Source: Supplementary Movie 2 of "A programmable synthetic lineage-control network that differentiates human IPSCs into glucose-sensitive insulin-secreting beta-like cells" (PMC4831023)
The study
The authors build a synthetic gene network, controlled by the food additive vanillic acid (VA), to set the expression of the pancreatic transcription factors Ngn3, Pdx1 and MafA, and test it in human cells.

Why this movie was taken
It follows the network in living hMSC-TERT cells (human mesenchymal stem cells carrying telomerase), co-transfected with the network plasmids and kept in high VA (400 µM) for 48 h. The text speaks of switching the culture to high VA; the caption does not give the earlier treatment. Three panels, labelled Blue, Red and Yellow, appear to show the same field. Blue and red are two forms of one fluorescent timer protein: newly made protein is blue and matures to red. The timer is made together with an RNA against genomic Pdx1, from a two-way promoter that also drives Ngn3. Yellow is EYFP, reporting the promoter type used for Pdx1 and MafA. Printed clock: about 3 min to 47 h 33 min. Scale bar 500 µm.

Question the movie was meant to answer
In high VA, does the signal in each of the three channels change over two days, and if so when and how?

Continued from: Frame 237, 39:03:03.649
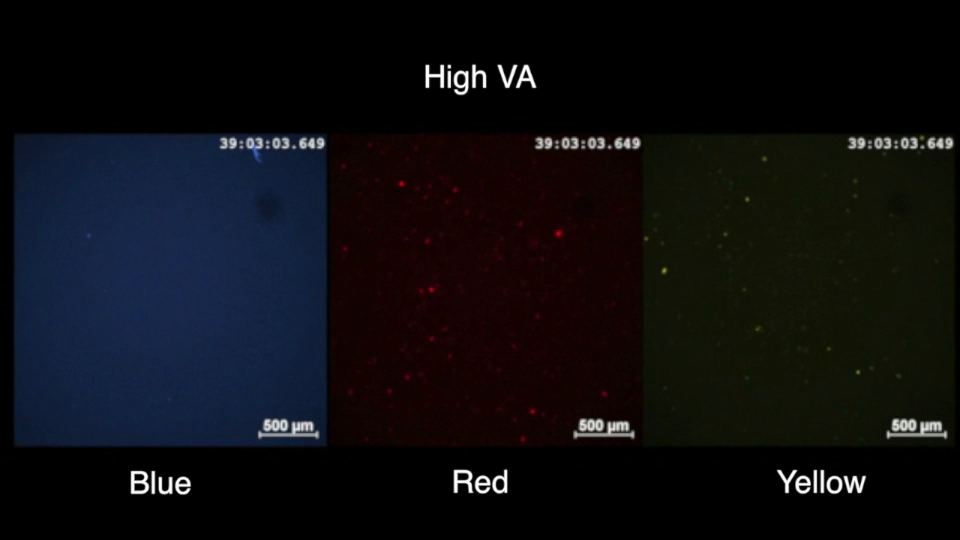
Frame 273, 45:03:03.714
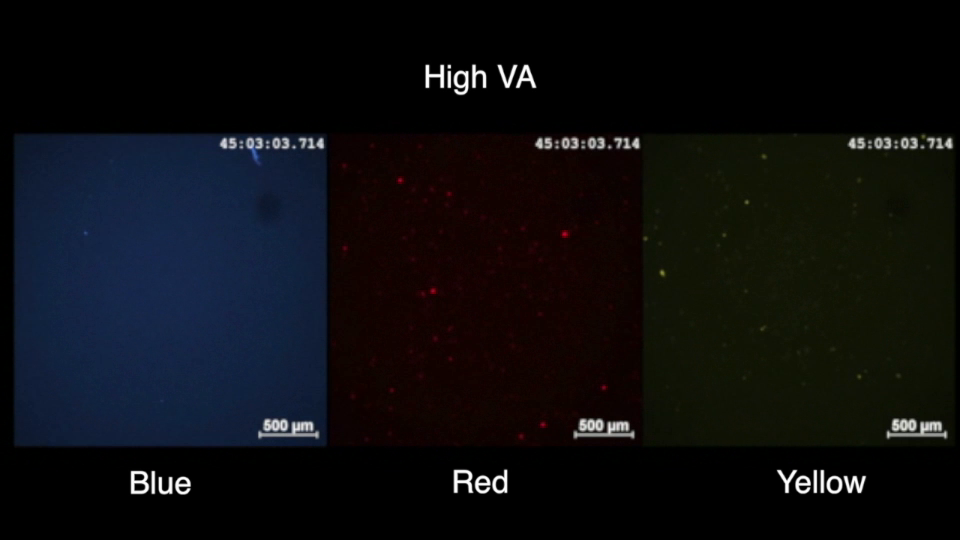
The carriers are now mostly running down proteins they made earlier, with little sign of new output from either branch. The Ngn3-type branch stays nearly silent: the blue cell without strong red persists, plus a very faint one near the bottom that drifts roughly 60-70 µm.

Mature timer holds in the brightest cells, while several weaker ones, including cells in the middle and lower left of the field, fade gradually. Turnover or dilution without resupply remains the likely cause, though a darker background adds to the effect. One bright low cell travels about 140 µm, mostly before 42 h, and the bright right-hand cell about 50 µm. Both stay bright to 45 h, so this is probably migration of living cells still carrying old timer.

EYFP also keeps declining, by about 30% in total: a lower-field cell loses about half its signal by 44 h, and others dim, including slightly the bright inner edge cell. With no clear new responders, the Pdx1/MafA-type promoter is probably no longer replacing the EYFP being lost.

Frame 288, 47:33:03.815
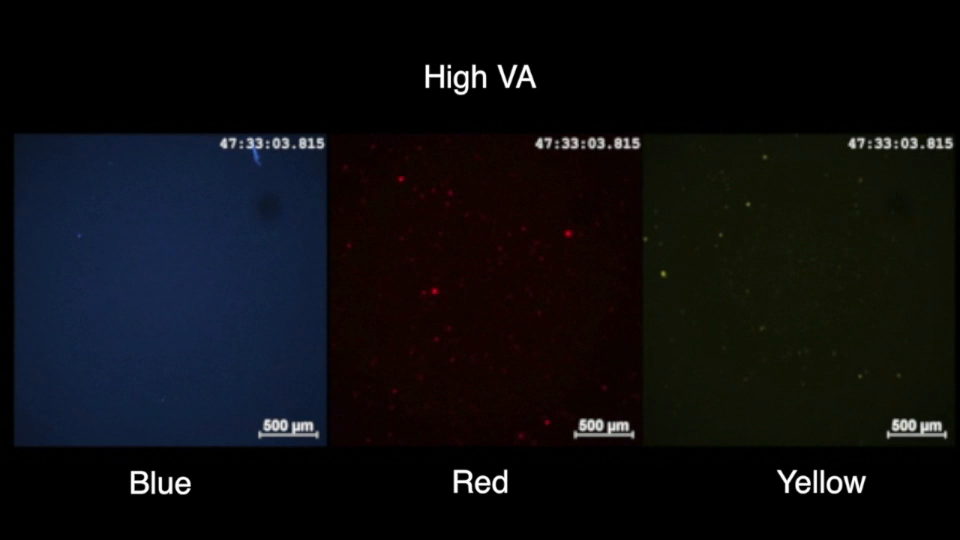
The network ends the movie with the Ngn3-type branch nearly silent and the Pdx1/MafA-type response waning. Clear blue remains only in the cell without strong red, which migrates about 60 µm further, suggesting it is alive; its signal may be low synthesis or autofluorescence. Mature timer persists in the brightest carriers. The late starter low near the edge loses about half of its red between 45.5 and 46.5 h, then stays at that level. That is too fast for turnover of a stable protein and suggests partial leakage, a shape change or a focus change. A few EYFP cells dim slightly and none newly respond, while the inner edge cell stays bright.

Across two days, new timer halved by about 6 h, stayed on a low plateau from about 9 to 18 h as late-starting cells offset others, and was nearly gone by 33-39 h. Mature timer rose to about 8.5 h, held to about 23 h and outlasted it. EYFP appeared at 2.5-3.5 h, rose to about 20 h, peaked near 27 h and halved by the end. The same field had gained timer for 59 h in medium VA with EYFP nearly silent, so the reversal follows the switch to high VA. Few single cells show both steps, and without cells kept longer in medium VA, plasmid loss could explain part of the late decline.

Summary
The network is meant to translate VA dose into a choice between two promoter branches: VA, through an odorant receptor and cAMP, builds a transactivator for the Ngn3-type branch and at high dose releases it from DNA, while EYFP sits on a separate cAMP-responsive promoter. The paper's other movie shows this same field beforehand, in medium VA: over 59 h new timer climbed from a few cells to about fifty, mature timer followed, and EYFP stayed nearly silent. In high VA that trend reverses. New timer halved by about 6 h while mature timer more than doubled. EYFP emerged at 2.5-3.5 h, reached about two dozen cells by 11.5 h, kept rising to about 20 h and peaked near 27 h. Shutdown was not uniform: some cells first made timer only after 7-8 h, giving a low plateau of new timer from about 9 to 18 h. Holdout cells lost new timer by 31-33 h and the last faint ones by 38-39 h, leaving one clear blue cell with weak red. Mature timer lingered as stable old protein. EYFP halved between about 27 and 47.5 h with no clear new responders. Three bright mature-timer cells were lost abruptly between 20 and 25.5 h.

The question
Yes, all three signals change. Blue falls steadily, to about half by 6 h and a third by 9-10 h, holds near that level to about 18 h as late starters replace faders, and is nearly gone by 33-39 h. Red doubles by about 2.5 h, rises to about 2.7 times its start by 8.5 h, holds to about 23 h, then declines by roughly 40% but outlasts blue. Yellow appears at 2.5-3.5 h, rises to about 20 h, peaks near 27 h and halves by the end. The 3 min, 5:33, 11:33, 26:33, 33:03 and 47:33 frames show this sequence. The movie answers the timing question clearly for the population. Because the same field did the opposite in medium VA, a VA-driven switch is well supported, though not proven: few single cells show both steps, there is no parallel culture kept in medium VA, and violet light can convert mCherry-derived timers from blue to red (PMC8952768). Blue that rises or stays high in some cells under the same imaging means light is not the main cause.

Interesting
First, cells shut down the Ngn3-type branch at very different times, from about 2 h to beyond 30 h, and several cells first switch it on hours after high VA begins; the clearest rises from 7 h, peaks at about 17-19 h and turns red with a delay of several hours. Plasmid dose, receptor level or slow build-up of the transactivator could set the delay. I am confident of the spread and of the late bursts but not of their cause; a constitutive marker on each plasmid, with single-cell tracking, would test it.

Second, EYFP cells mostly lack strong mature timer, and strong timer cells mostly lack EYFP. The branches may be activated in different cells rather than in sequence within one cell, or co-transfection may be uneven. The one mid-field cell with strong red and EYFP had faint EYFP from the first frame, so it shows no sequence, and another EYFP cell gained faint new timer only near 29 h, the reverse of the intended order. I am moderately sure of the poor overlap, since dim signals could be missed. Placing both reporters on one integrated construct would separate these explanations.

Third, three of the brightest mature-timer cells each lost about 90% or more of their signal within half an hour, near 20.5, 23.5 and 25.5 h; two left faint remnants in place, which fits death with leakage better than clean detachment. High expression may burden or kill cells, though three cells are few. Brightfield imaging with a death dye, and a timer-only control, would test this.

